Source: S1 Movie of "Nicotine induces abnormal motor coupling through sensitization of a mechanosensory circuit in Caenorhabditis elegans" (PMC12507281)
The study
The authors expose young adult Caenorhabditis elegans hermaphrodites to nicotine (1 mM, usually 3 h), move them to nicotine-free agar plates with a thin layer of E. coli OP50 bacteria, and study their crawling and the defecation motor program (DMP), a rhythm of body muscle contractions recurring about every 45 s.

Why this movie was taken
It is the control without nicotine. It shows a wild-type (N2) worm, labelled "N2 -nic", over three consecutive DMP cycles; a companion movie shows a nicotine-exposed worm. There is one panel, a greyscale view with the worm dark on a pale background and no fluorescent marker. A thin circle is drawn around the worm; its meaning is not stated. A label reads "1X" in the first frame and "10X" in the last, probably playback speed, though this is not stated. No clock or scale bar is visible in these frames. Locomotion in the study was recorded at 10 frames per s, but the timing of this file is not given.

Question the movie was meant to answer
How does an untreated worm move around the time of each DMP, and does its direction of crawling change?

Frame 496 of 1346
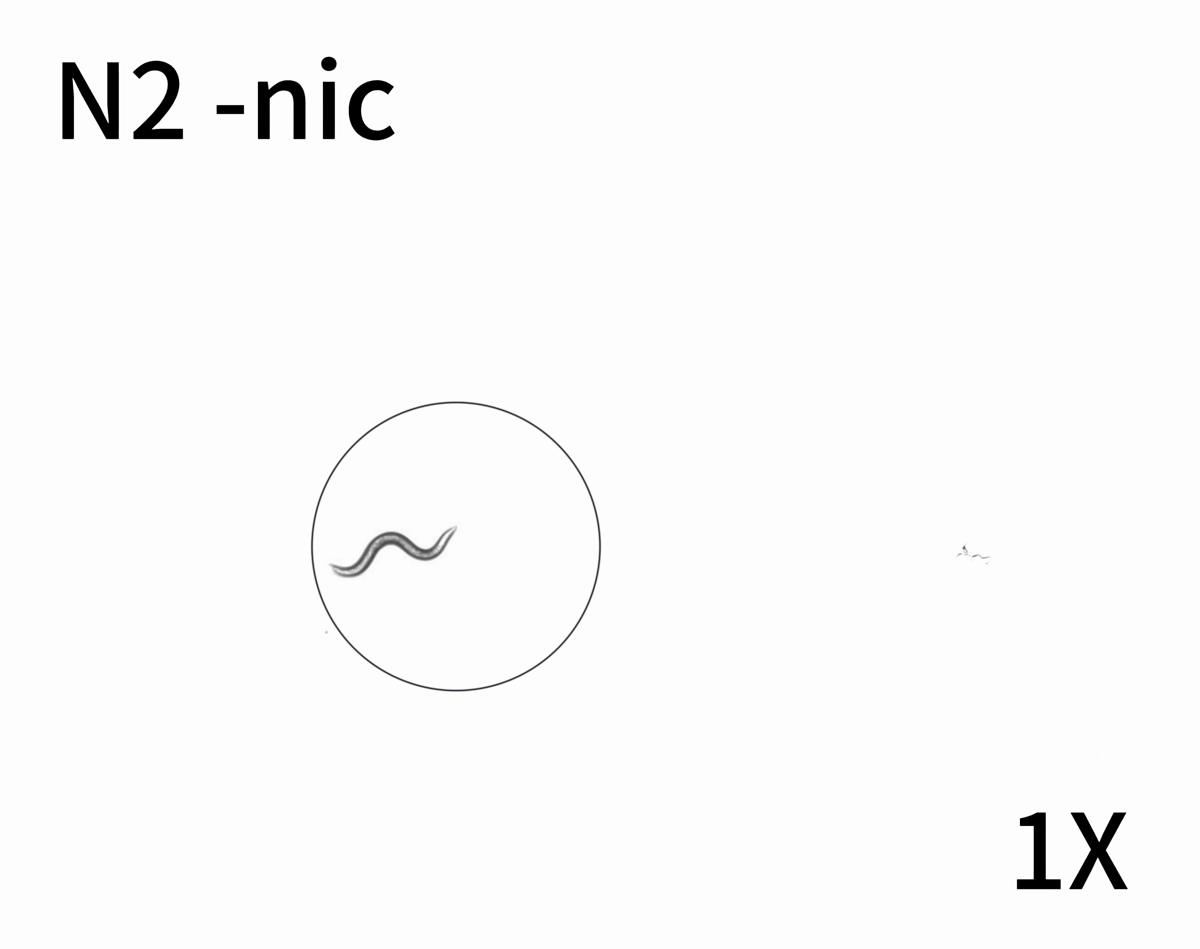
An adult *C. elegans* lies on its side and crawls by passing dorsal-ventral bends along its body. Known circuitry explains the bends: cholinergic motor neurons excite muscle on one side while GABA neurons relax the other, with B-type neurons driving forward crawling and A-type neurons backward. The DMP has a separate pacemaker, the intestine, where periodic IP3-dependent calcium waves trigger it. Protons released from the gut contract posterior body muscle; the peptide NLP-40 then activates AVL and DVB, which drive the anterior contraction and the expulsion of gut contents (PMC9120479). Since both programs use body wall muscle, the experiment asks whether each DMP interrupts crawling or changes its direction. This untreated worm gives the baseline against which nicotine, an agonist of acetylcholine receptors, can be judged.

The worm has already passed one marked DMP (label from frame 88). Its rear darkened and shortened, forward crawling slowed to about a fifth of its former rate for some 25 frames, and then it went on forward without turning back. It has since crawled about seven body lengths along its track during a stretch played at 10X. It now holds a crawling posture near full length, with about one and a half alternating bends, and is between DMPs. The pale, finely tapered end leads and is the head, where the pharynx lacks dark gut granules; the trailing end is the tail. The circle encloses a twofold enlarged view, so distances must be judged in body lengths.

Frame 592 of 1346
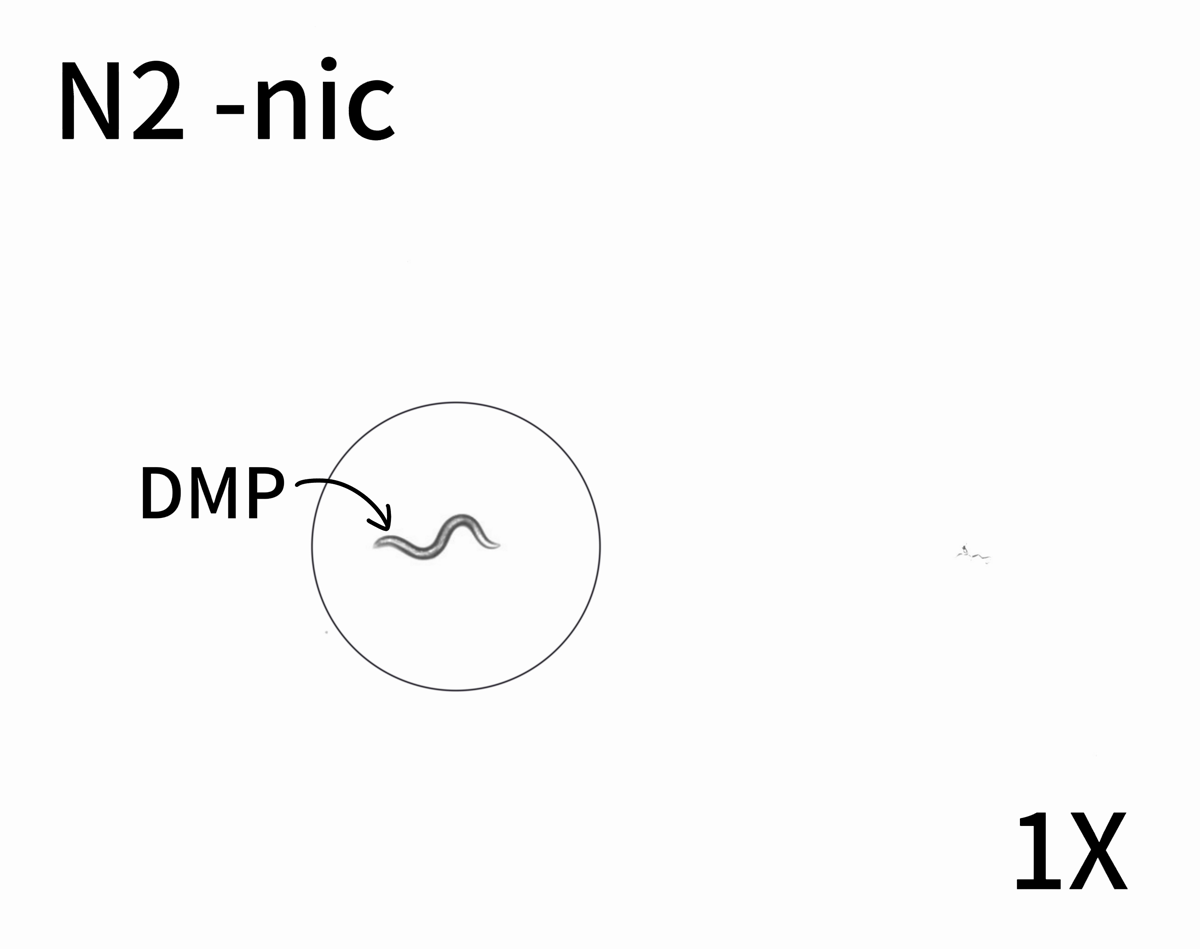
The worm is entering a DMP, which the authors now mark at its tail, after crawling steadily forward by a little over a third of its body length. It has nearly followed its own track: the middle bends of the earlier posture remain in almost the same places on the plate, while the body has slid through them and the head has formed a new bend in front. The wave has therefore passed tailward relative to the body, as expected when B-type motor neurons dominate, and no backward step interrupts the approach.

The posterior contraction is only beginning. The tail tip has just started to darken, probably because contracting muscle thickens and compresses the gut-filled rear, while the body as a whole is still close to its earlier length. By the standard model the calcium wave is now in the posterior intestine and protons are exciting the overlying muscle, although nothing in this unlabelled movie reports calcium or pH. Crawling shows no slowing before this point.

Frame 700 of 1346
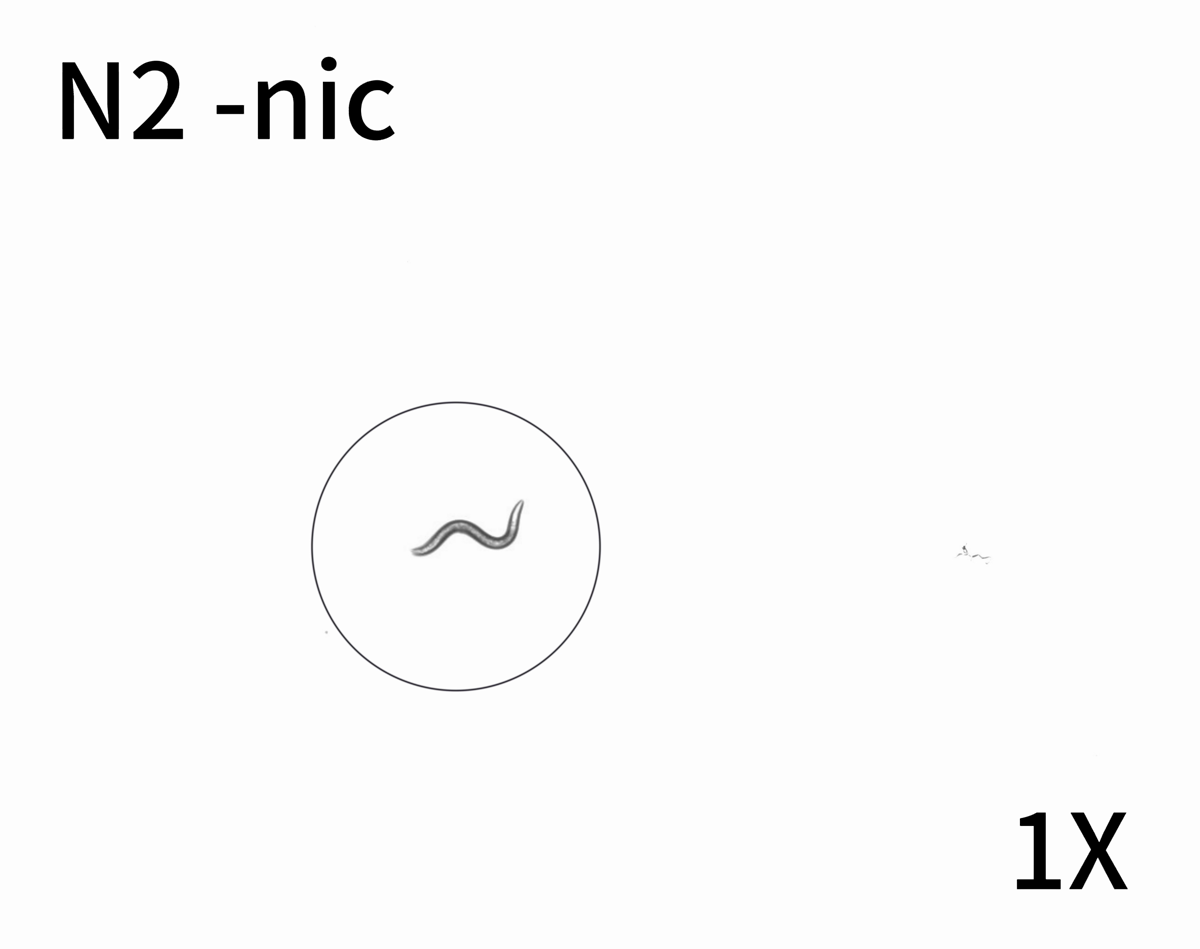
The worm has gone through the posterior contraction without reversing, though its forward drive dipped while the contraction built. The darkening that began at the tail tip spread forward over about the rear quarter of the body within some 25 frames, and the tail became dark and blunt. By frame 622 the rear two-fifths had shortened by about a tenth while the front stretched slightly, so the whole body lost only a few percent. This fits posterior muscle contracting on both sides at once, pushing body contents forward.

Forward speed fell to about a quarter of its earlier value around frames 616 to 640, then recovered by about 690 as the rear began to relax. The worm gained somewhat over a quarter of a body length in all, with bends still fixed on the plate and passing tailward, so B-type drive was probably weakened but not replaced by A-type drive. In other worms, averaged over many cycles, backward movement becomes most likely between the posterior and anterior contractions (PMC4657007); this cycle shows only slowing.

The head meanwhile swung several times from side to side and now bends steeply to one side, probably driven by head motor neurons such as SMD and RMD. The body is still slightly short, so relaxation is not complete.

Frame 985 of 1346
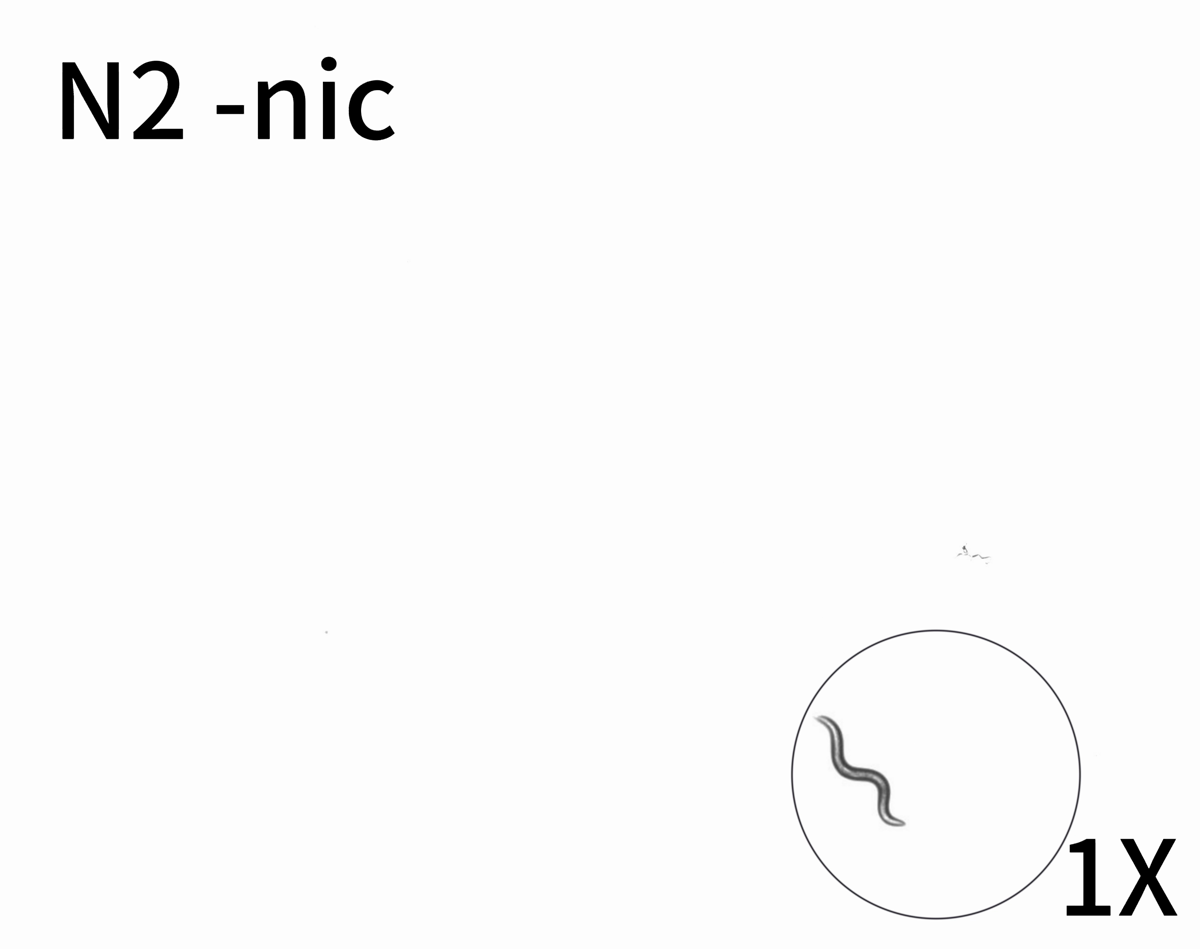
The worm has continued forward for about nine body lengths along its winding track, most of it in a 10X stretch, and has turned to a new course without a detectable reversal. After frame 700 the rear relaxed and the worm briefly crawled slightly faster than before the DMP. From about frame 750 it slowed again and shortened by about 4%, mostly in its front third, and the tail tip darkened just before the 10X stretch. This second contraction follows the first by less than a tenth of the cycle, so it is probably the anterior contraction, driven by AVL, with the enteric step beginning; no expelled material is visible.

During the 10X stretch the pale head leads throughout. The distance per frame is about ten times greater than at 1X, which confirms that the label is playback speed and that the worm did not speed up. The worm reoriented by gradual steering over several body waves, not by a reversal and sharp turn, although a backward step much shorter than a body length could escape this fast playback. The steep head bend seen earlier was followed by the body as an ordinary bend of the crawling wave, so it was not the start of this turn.

At the end of the interval the worm is fully extended, pale head leading, and crawling between DMPs.

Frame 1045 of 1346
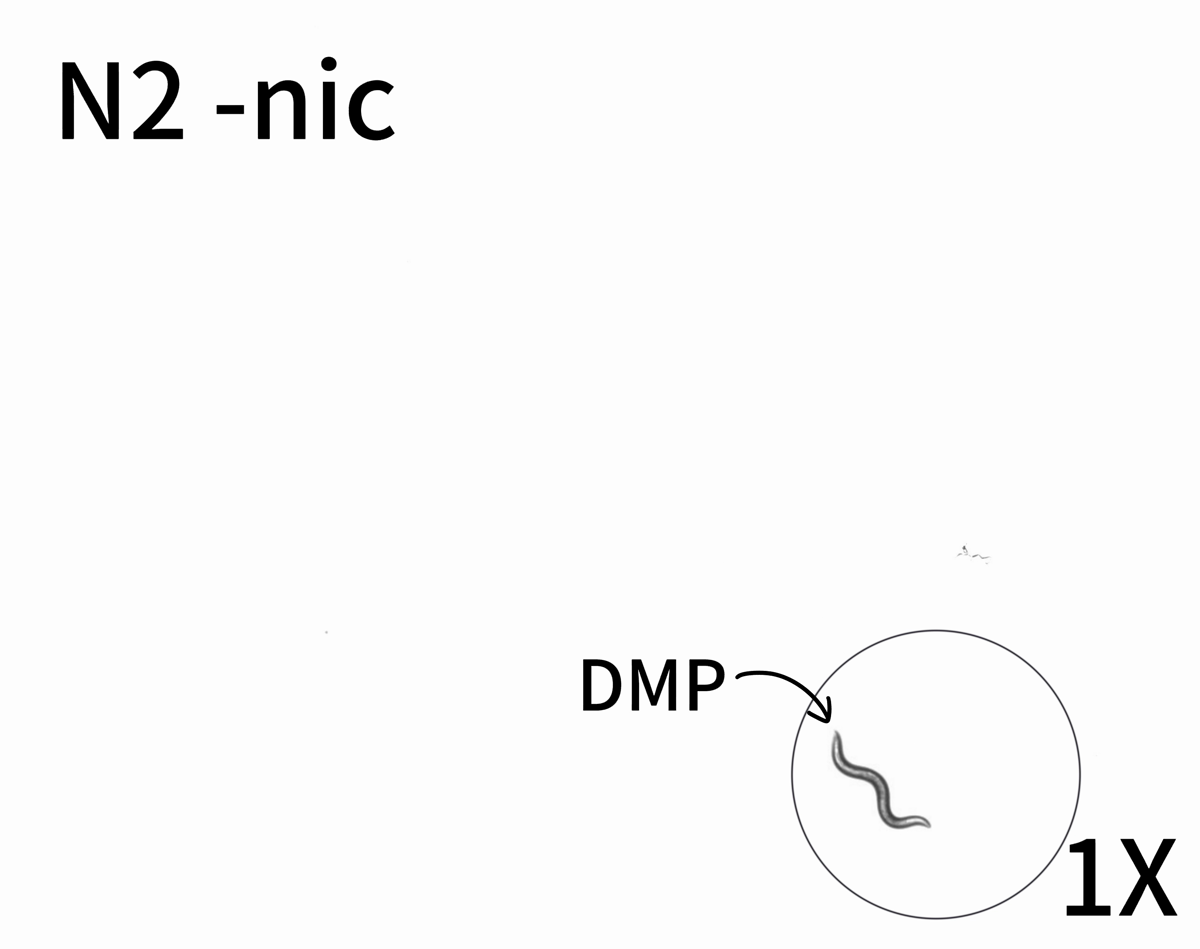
The worm has reached another marked DMP while crawling forward, so no change of direction occurs in the approach to it. Its middle bends hold almost the same places on the plate while the body has slid through them by about a sixth of its length, with the pale head leading. Bends are therefore passing toward the tail, which fits drive dominated by B-type motor neurons. The head has extended the path with a new, shallow bend, probably shaped by head motor neurons.

At the marker the posterior contraction is beginning: the tail tip has been darkening over the last few frames, as in the earlier cycle, while the body is still nearly at full length. The gut pacemaker has presumably fired. The worm enters this DMP somewhat more slowly than the one before, at about two-thirds of that earlier advance per frame and with a brief slow spell around frames 1015 to 1030, so forward drive was already weaker before any strong contraction.

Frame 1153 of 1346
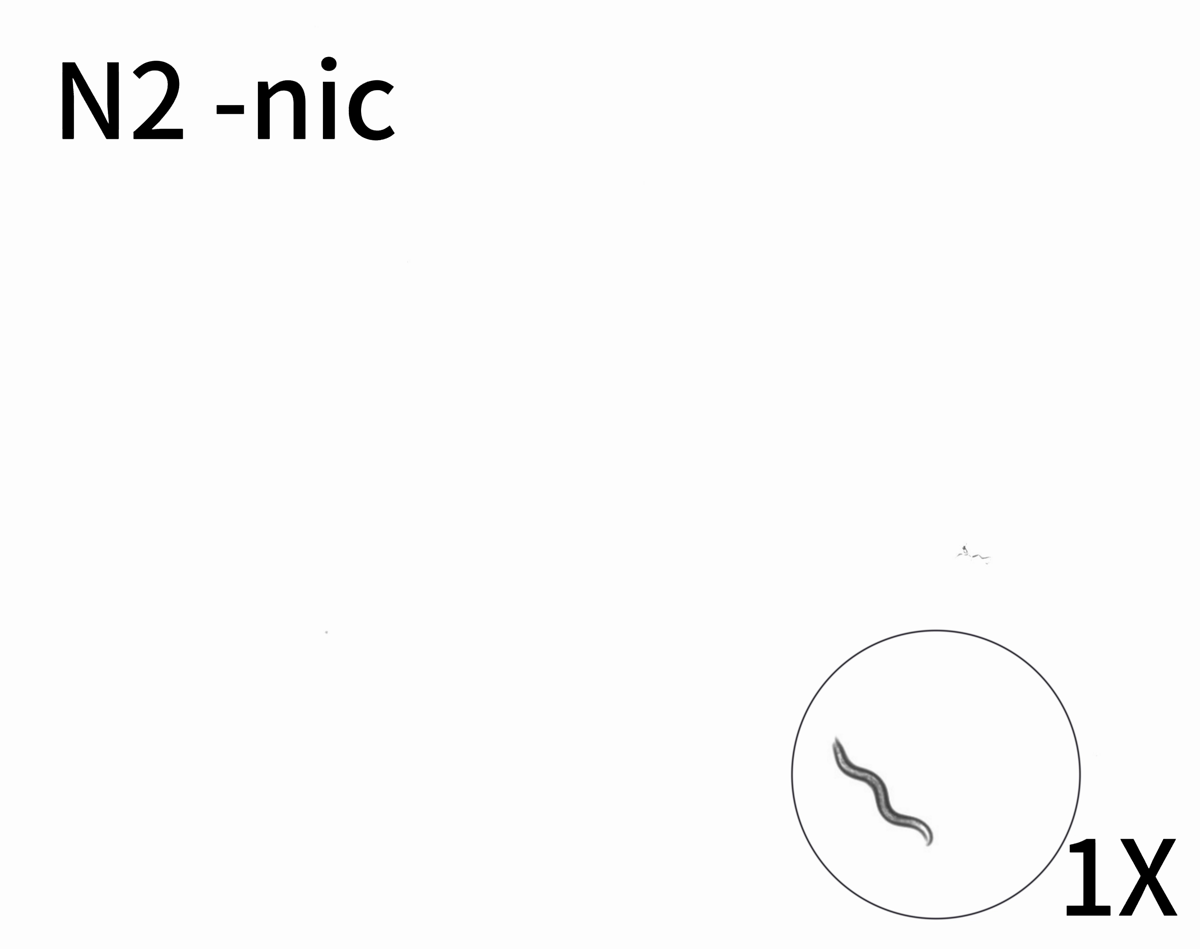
The worm stops crawling during this posterior contraction but does not reverse. As in the earlier cycle, darkening spreads from the tail tip over about the rear quarter within some 20 frames. By frames 1075 to 1096 the rear two-fifths has shortened by about a tenth, the front has stretched by about 5%, and the whole body is only a few percent shorter. The midbody gains about a twentieth of a body length before about frame 1070 and then stays almost still for some 70 frames, drifting back by no more than about a hundredth of a body length. This is a pause: drive to the body wave has dropped, with no sign that A-type motor neurons took over. The earlier contraction only slowed the worm, so the strength of the interruption varies between cycles.

The head keeps working while the body waits. It straightens and curls repeatedly, ending steeply curled to one side, probably through head motor neurons such as SMD and RMD. Head swings without body movement fit earlier evidence that head and body oscillators are separable (PMC5780044). The rear has begun to relax but is still darker than before the contraction.

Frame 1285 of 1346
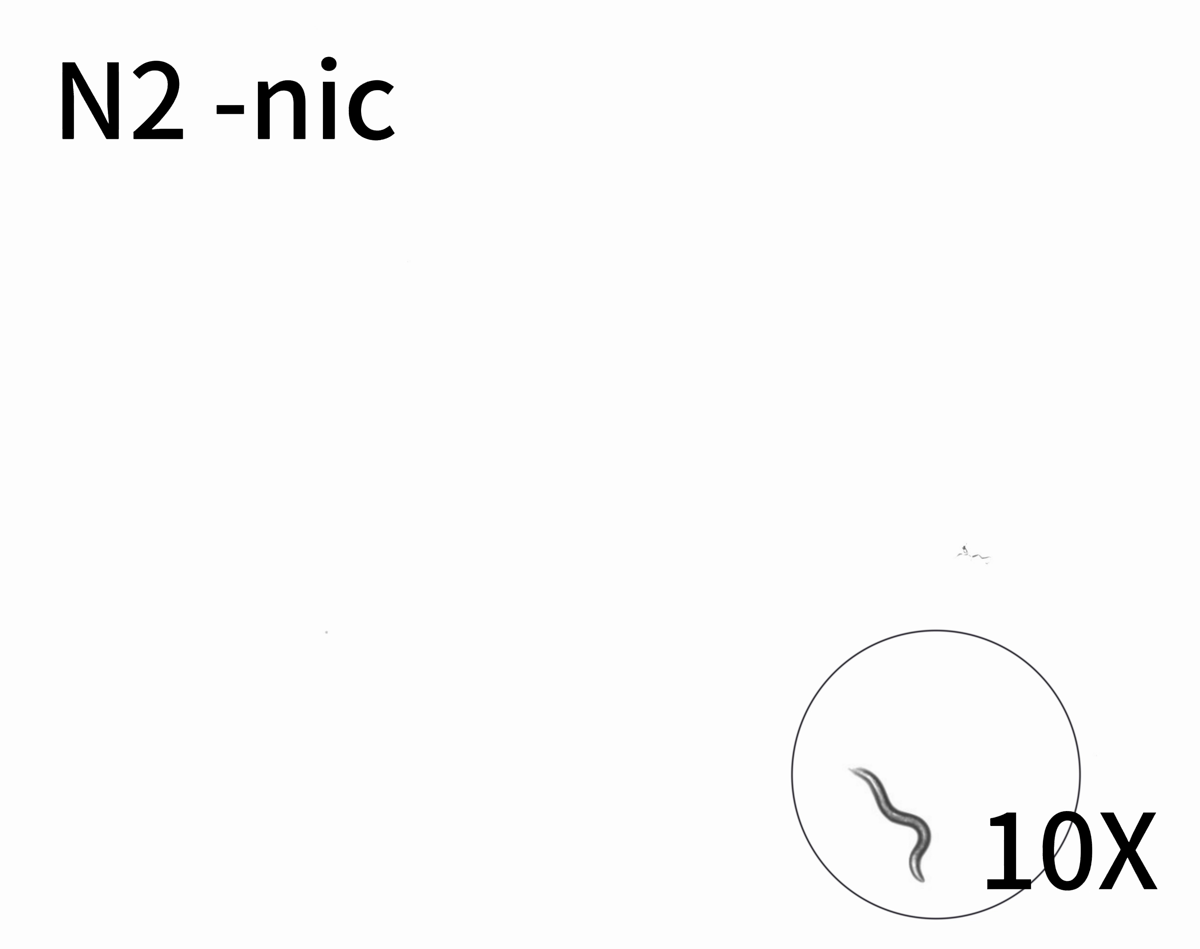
The worm resumes forward crawling as the rear relaxes, so this DMP produced a pause and not a change of direction. From about frame 1155 its midbody advances by about a fifth of a body length, reaching an ordinary crawling rate around frames 1175 to 1200, with bends again passing tailward as expected when B-type motor neurons dominate.

The worm then stalls again for some tens of frames as a second contraction arrives. The body shortens by about 4% to a minimum near frame 1240, at its front and at the tail tip while the middle changes little, and the tail tip darkens and narrows within a few frames before relaxing. This comes about 190 frames after the posterior contraction began, less than a tenth of the cycle, so it is probably the anterior contraction with the enteric muscle contraction that normally expels gut contents. No expelled material is seen. This second stop, together with the slow restart, explains why the net gain is small; the 10X label appears only at the very end and does not affect it.

The steep head curl was more than a passing swing: the following body now occupies it as a deep bend, and the head has added an opposite bend ahead. This has turned the front of the track toward the curl's side, a steering change made without reversing, probably through biased head motor output.

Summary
Known work supports two motor programs sharing body wall muscle. Cholinergic and GABA motor neurons pass alternating bends along the body, while the intestine's calcium rhythm triggers each DMP through protons and NLP-40 (PMC9120479). The file has no clock, so times are frame numbers; the worm is shown twofold enlarged at 1X around each DMP and unmagnified at 10X between them. In all three cycles (labels at 88, 592 and 1045) the untreated worm arrived crawling forward, head first. Its rear then darkened from the tail tip forward and the rear two-fifths shortened by about 10 to 15% while the front stretched slightly: the posterior contraction. Forward crawling fell to about a fifth or a quarter of its rate for some 25 frames in the first two cycles and stopped for about 70 frames in the third, then resumed. About 190 frames after the first contraction a second, about 4% shortening involving the front and tail tip came with another slowdown, probably the anterior and enteric contractions, though the second cycle's close view ends as it develops. No expelled material was seen. Between DMPs the worm crawled about seven and nine body lengths along its track, steering gradually without a detectable reversal.

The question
The movie answers it for this worm. It moved forward before, through and after each of three DMPs, and its direction did not change: at 1X the midbody never slipped back by more than about a hundredth of a body length. What changed was speed, with a slowdown or pause at the posterior contraction and another at the second contraction. The companion nicotine-exposed worm, followed in the same way, switched direction after each of its three DMPs; in its first cycle it clearly ran tail first, by about 0.8 body lengths. One worm per condition cannot show how often either happens. In other untreated worms backward movement does become more likely between the two contractions (PMC4657007), so forward-only cycles need not be universal. A small backward step could be missed in the 10X stretches.

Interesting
First, the interruption was graded: slowing in two cycles and a long pause in the third, which the worm also entered at lower speed. DMP output may weaken forward drive by a similar amount each time and stop only a worm that is already slow. This is a guess from three cycles. Plotting speed loss against prior speed over many cycles, including AVL- or DVB-ablated worms, would test it.

Second, during the third cycle's pause the head kept swinging while the body wave stood still, so the DMP seems to spare head oscillation. The observation is clear; the cause is not. Earlier work separates head and body oscillators (PMC5780044). Imaging SMD, RMD and B-type neurons through a DMP would show which fall silent.

Third, as the rear shortened, the front lengthened by about 4 to 6%, in all three cycles. Pressure from the rear may push fluid and gut contents forward, or front muscle may relax. The measurement follows internal texture, so gut sliding within the body could mimic part of it. Fluorescent marks on body wall muscle would separate these.

